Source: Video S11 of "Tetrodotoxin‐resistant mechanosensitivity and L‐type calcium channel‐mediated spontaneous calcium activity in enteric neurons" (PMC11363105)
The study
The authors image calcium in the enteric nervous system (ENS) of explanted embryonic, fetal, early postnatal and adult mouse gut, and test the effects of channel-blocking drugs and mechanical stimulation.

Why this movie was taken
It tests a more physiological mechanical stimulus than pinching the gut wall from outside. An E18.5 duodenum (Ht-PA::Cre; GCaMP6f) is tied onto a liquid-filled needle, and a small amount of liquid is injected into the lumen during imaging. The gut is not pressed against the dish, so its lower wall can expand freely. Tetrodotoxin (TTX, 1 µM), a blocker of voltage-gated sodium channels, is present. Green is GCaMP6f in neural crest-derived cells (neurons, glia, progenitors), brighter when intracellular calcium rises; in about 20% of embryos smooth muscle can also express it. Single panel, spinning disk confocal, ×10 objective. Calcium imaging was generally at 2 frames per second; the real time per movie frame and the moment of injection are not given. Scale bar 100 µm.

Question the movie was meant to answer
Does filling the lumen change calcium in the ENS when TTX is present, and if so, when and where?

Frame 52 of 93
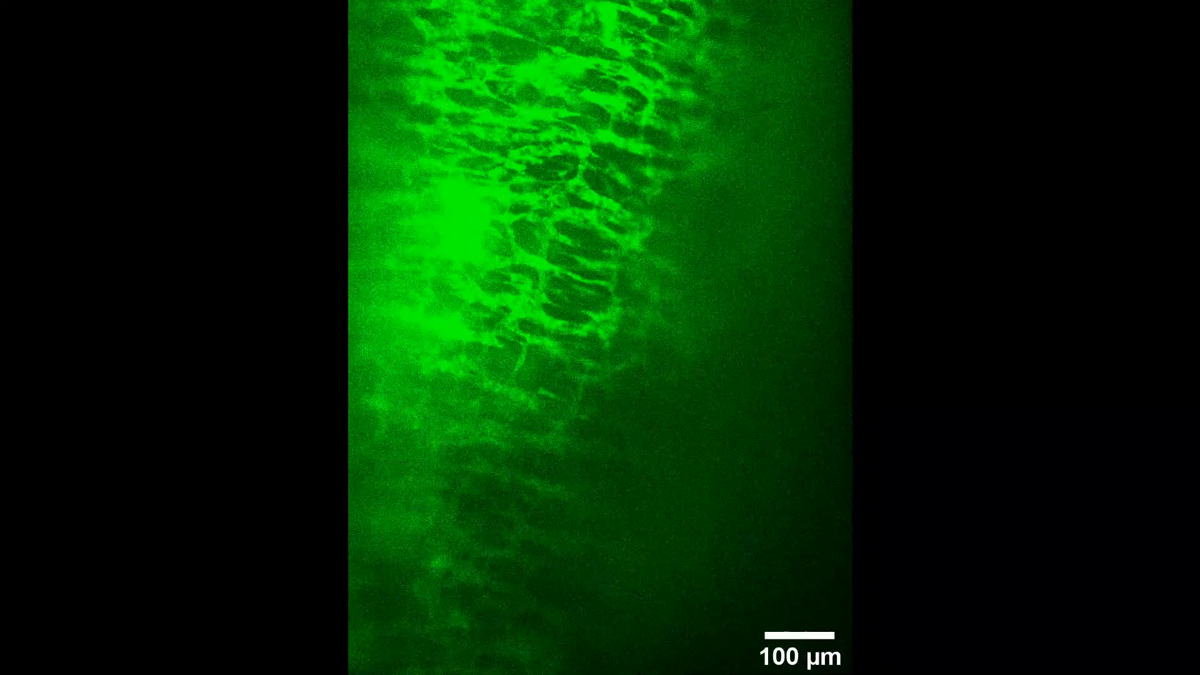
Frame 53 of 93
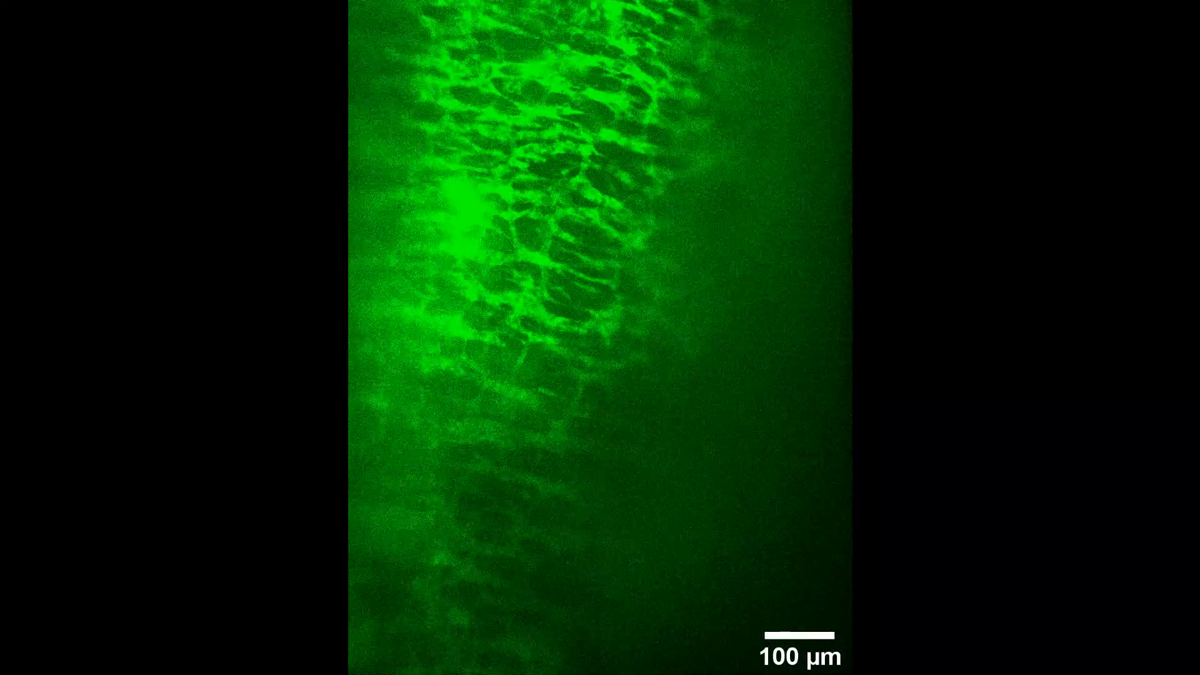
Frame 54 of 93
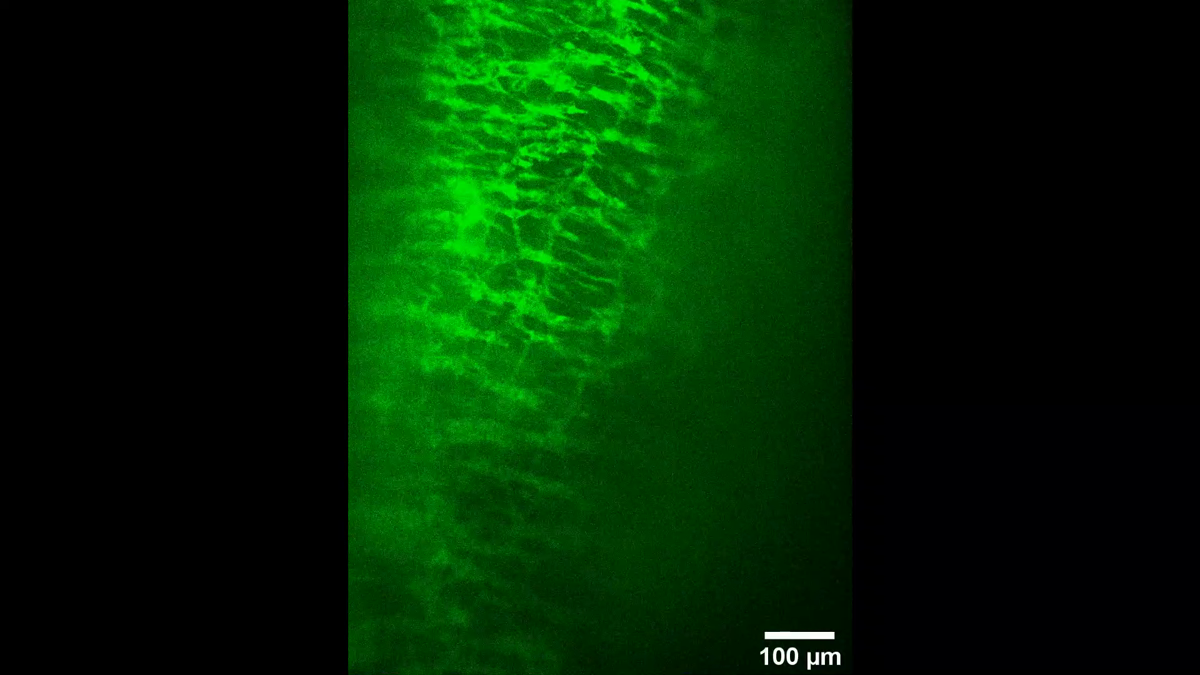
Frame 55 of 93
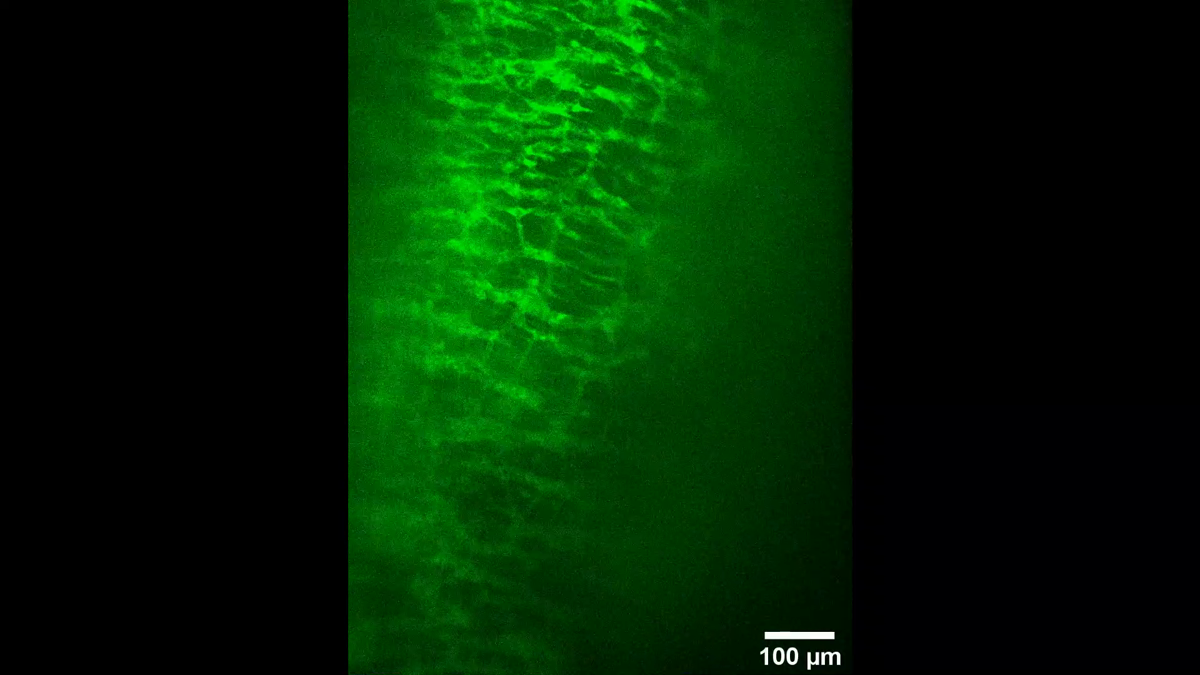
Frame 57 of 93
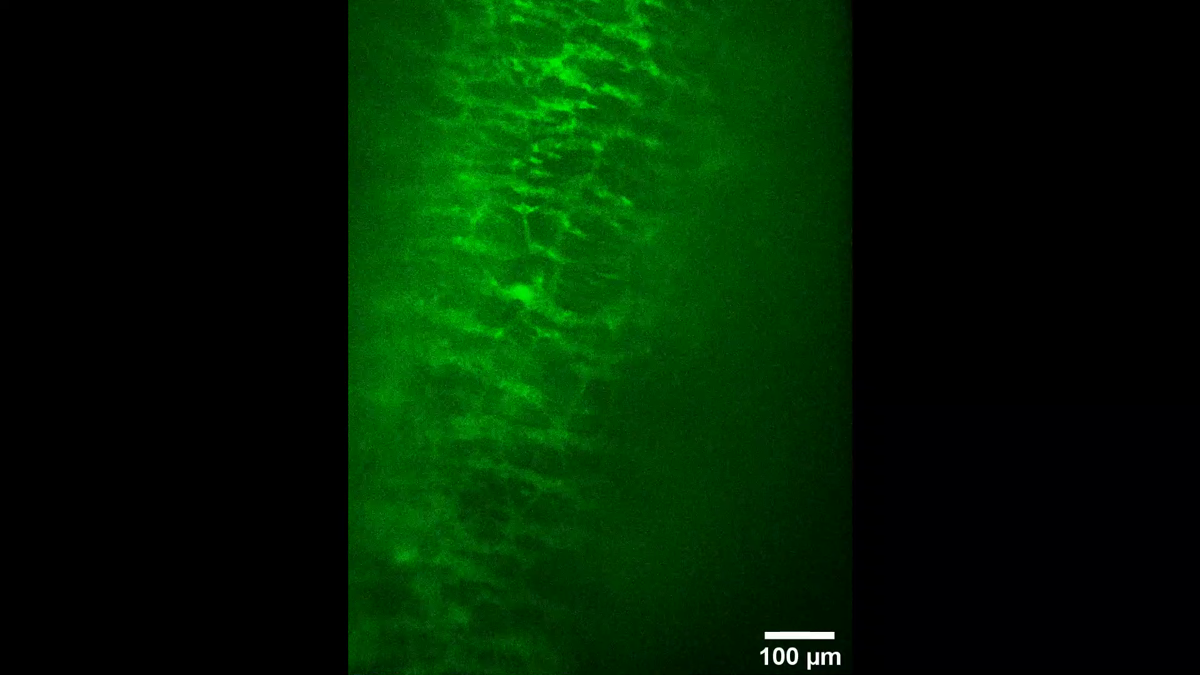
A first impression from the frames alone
A small site in the lower plexus fires repeatedly in TTX, possibly the same cell twice. Seen: a focus appears at frame 52, another about 50 µm away around 56-57, then a group peaks at 82 and a tighter spot lights at 84-87. The last lies within about 10 µm of the frame 52 site by the earlier note. Neighbouring ganglia do not follow. Background from the same study in the notes: such events nearly vanish in TTX without stimulation. Inference: a pacemaker-like or TTX-resistant cell, or a long after-effect of filling in a region without the main response.

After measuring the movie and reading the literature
Late single-cell calcium flashes after gut inflation
In one fetal mouse gut inflated with nerve sodium channels blocked, a small patch at the edge of the responding area flashed four times, one cell-sized spot at a time, and one spot probably lit twice; whether the inflation caused this is untested.

The claim is that after lumen filling in TTX a small site in the lower plexus lights repeatedly, perhaps one cell twice. What cannot be tested comes first: only three frames precede filling, so nothing here shows that inflation caused the flashes, and cell type and mechanism are unknown.

The flashes themselves are real. In this one movie a patch about 50 µm wide flashes four times at three positions: frame 52, a second spot 48 µm away at 56-58, a third at 81-83, and the brightest at 84-89. The last three reach about 1.7 times resting brightness, 29-40 times the resting noise, while nearby ganglia stay flat. The wall slides about 30 µm between the first and last flash. With the flashing spots left out of the motion estimate, these two fall within 6 µm, so one cell twice is likely but not certain. A cruder registration gives 14 µm, and the first flash occurs while tissue is still settling.

Some measurements narrow the story. The site is on the faint edge of the activated zone, not outside it. Five weaker events occur elsewhere after frame 70, though none exceeds a fifth of the main flash, and cells in the main zone also peak late at frames 61-67.

The other movies lean, weakly, towards an after-effect. In a second gut, pinched in TTX, separate spots light about 30-45 s later while the general signal falls. Of ten strong sites there, at least four of the eight listed are sound; four others sit at the ends of the sampled window. Unstimulated gut, once TTX has acted, has no strong site among 46 detected, against 17 of 132 before TTX. But those 46 weaker sites show TTX does not silence everything, and that movie is dimmer and differently scaled. Figure 1c also shows slight residual activity. I put an after-effect of stretch at 50% and unrelated residual activity at 35%.

'Pacemaker' is not supported by two flashes. Spread from the third to the fourth spot is possible for that pair only.

The source paper, my nearest opened match, reports the large transient rise and shows inflation as two frames in Figure 4m; it does not mention late single-cell flashes. Other opened work covers distension, TTX-insensitive activity at E11.5 and long glial signals. The title card says E11.5, but caption, figure and plexus shape say E18.5.

The deciding experiment is minutes of recording in TTX before and after inflation.

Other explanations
1. Residual TTX-resistant activity unrelated to inflation: about 35%. For: Figure 1c TTX points are 0 to about 0.3 Hz/mm2; 46 weak sites in S2 TTX; bright foci in Figure 4m before inflation, active or just bright. Against: no strong S2 event once TTX has acted, and the clustering after frame 70.
2. Pacemaker-like cell: about 5%. Two flashes show no rhythm.
3. Late tail of the main response, cell by cell, at the edge of the zone: overlaps with the preferred reading and fits the late peaks elsewhere at frames 61-67; it explains C1 and A better than B and C2 (30+ frames later).
4. Spread from B to C2 (20 µm, onset 3-4 frames later): possible, about 30% as a component, 1 pair only.
5. Focus or motion artefact: under 5% for A, B and C2; about 30% for C1.
6. Cell type: neurons, glia and progenitors all carry the reporter; untested. Smooth muscle is unlikely from the round, local spots.
7. Wrong stage (E11.5 title card), where TTX-resistant activity is expected: under 5%, from plexus geometry, caption and figure.

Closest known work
Nearest opened: PMC11363105 (the source): same movie and TTX-resistant stretch response. Left as new: only the late, one-cell-at-a-time flashes, in 1 inflated gut.
PMC9991307 (opened, meeting abstract): distension raises calcium in over 85% of adult mouse colon myenteric neurons; no TTX, no after-events.
PMC12876838 (opened by keyword): TTX-insensitive endogenous calcium activity in neural crest cells at E11.5, fading with differentiation; no stretch-evoked late events in the passages read.
PMC4639702 (opened by keyword): adult colon, glial calcium outlasts neural activity; no TTX in the passages returned.
PMC3388088 (opened by keyword): mechanosensitive mouse myenteric neurons, voltage dye; no delayed TTX events in the passages returned.
PMC4630284 (not opened, abstract only): slowly and ultra-slowly adapting mechanosensitive neurons; a lead.
Hao 2017, Dev Biol (cited by the source) was not found in the searches.

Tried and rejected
Raw-coordinate comparison of frames 52 and 84 (about 30 µm drift). Silent script failure, rerun in parts. First detector runs on S2 control and S10 were contaminated by scene changes and drift and not used. S10 before the pinch unusable. 'One S10 location active twice', in my first version, withdrawn: the spots are roughly 15 µm apart and differ in shape. 'Nothing else in the field' narrowed: 5 weak events elsewhere after frame 70, and late peaks elsewhere at frames 61-67. Rate per mm2 not computed, as S11 time per frame is unknown.

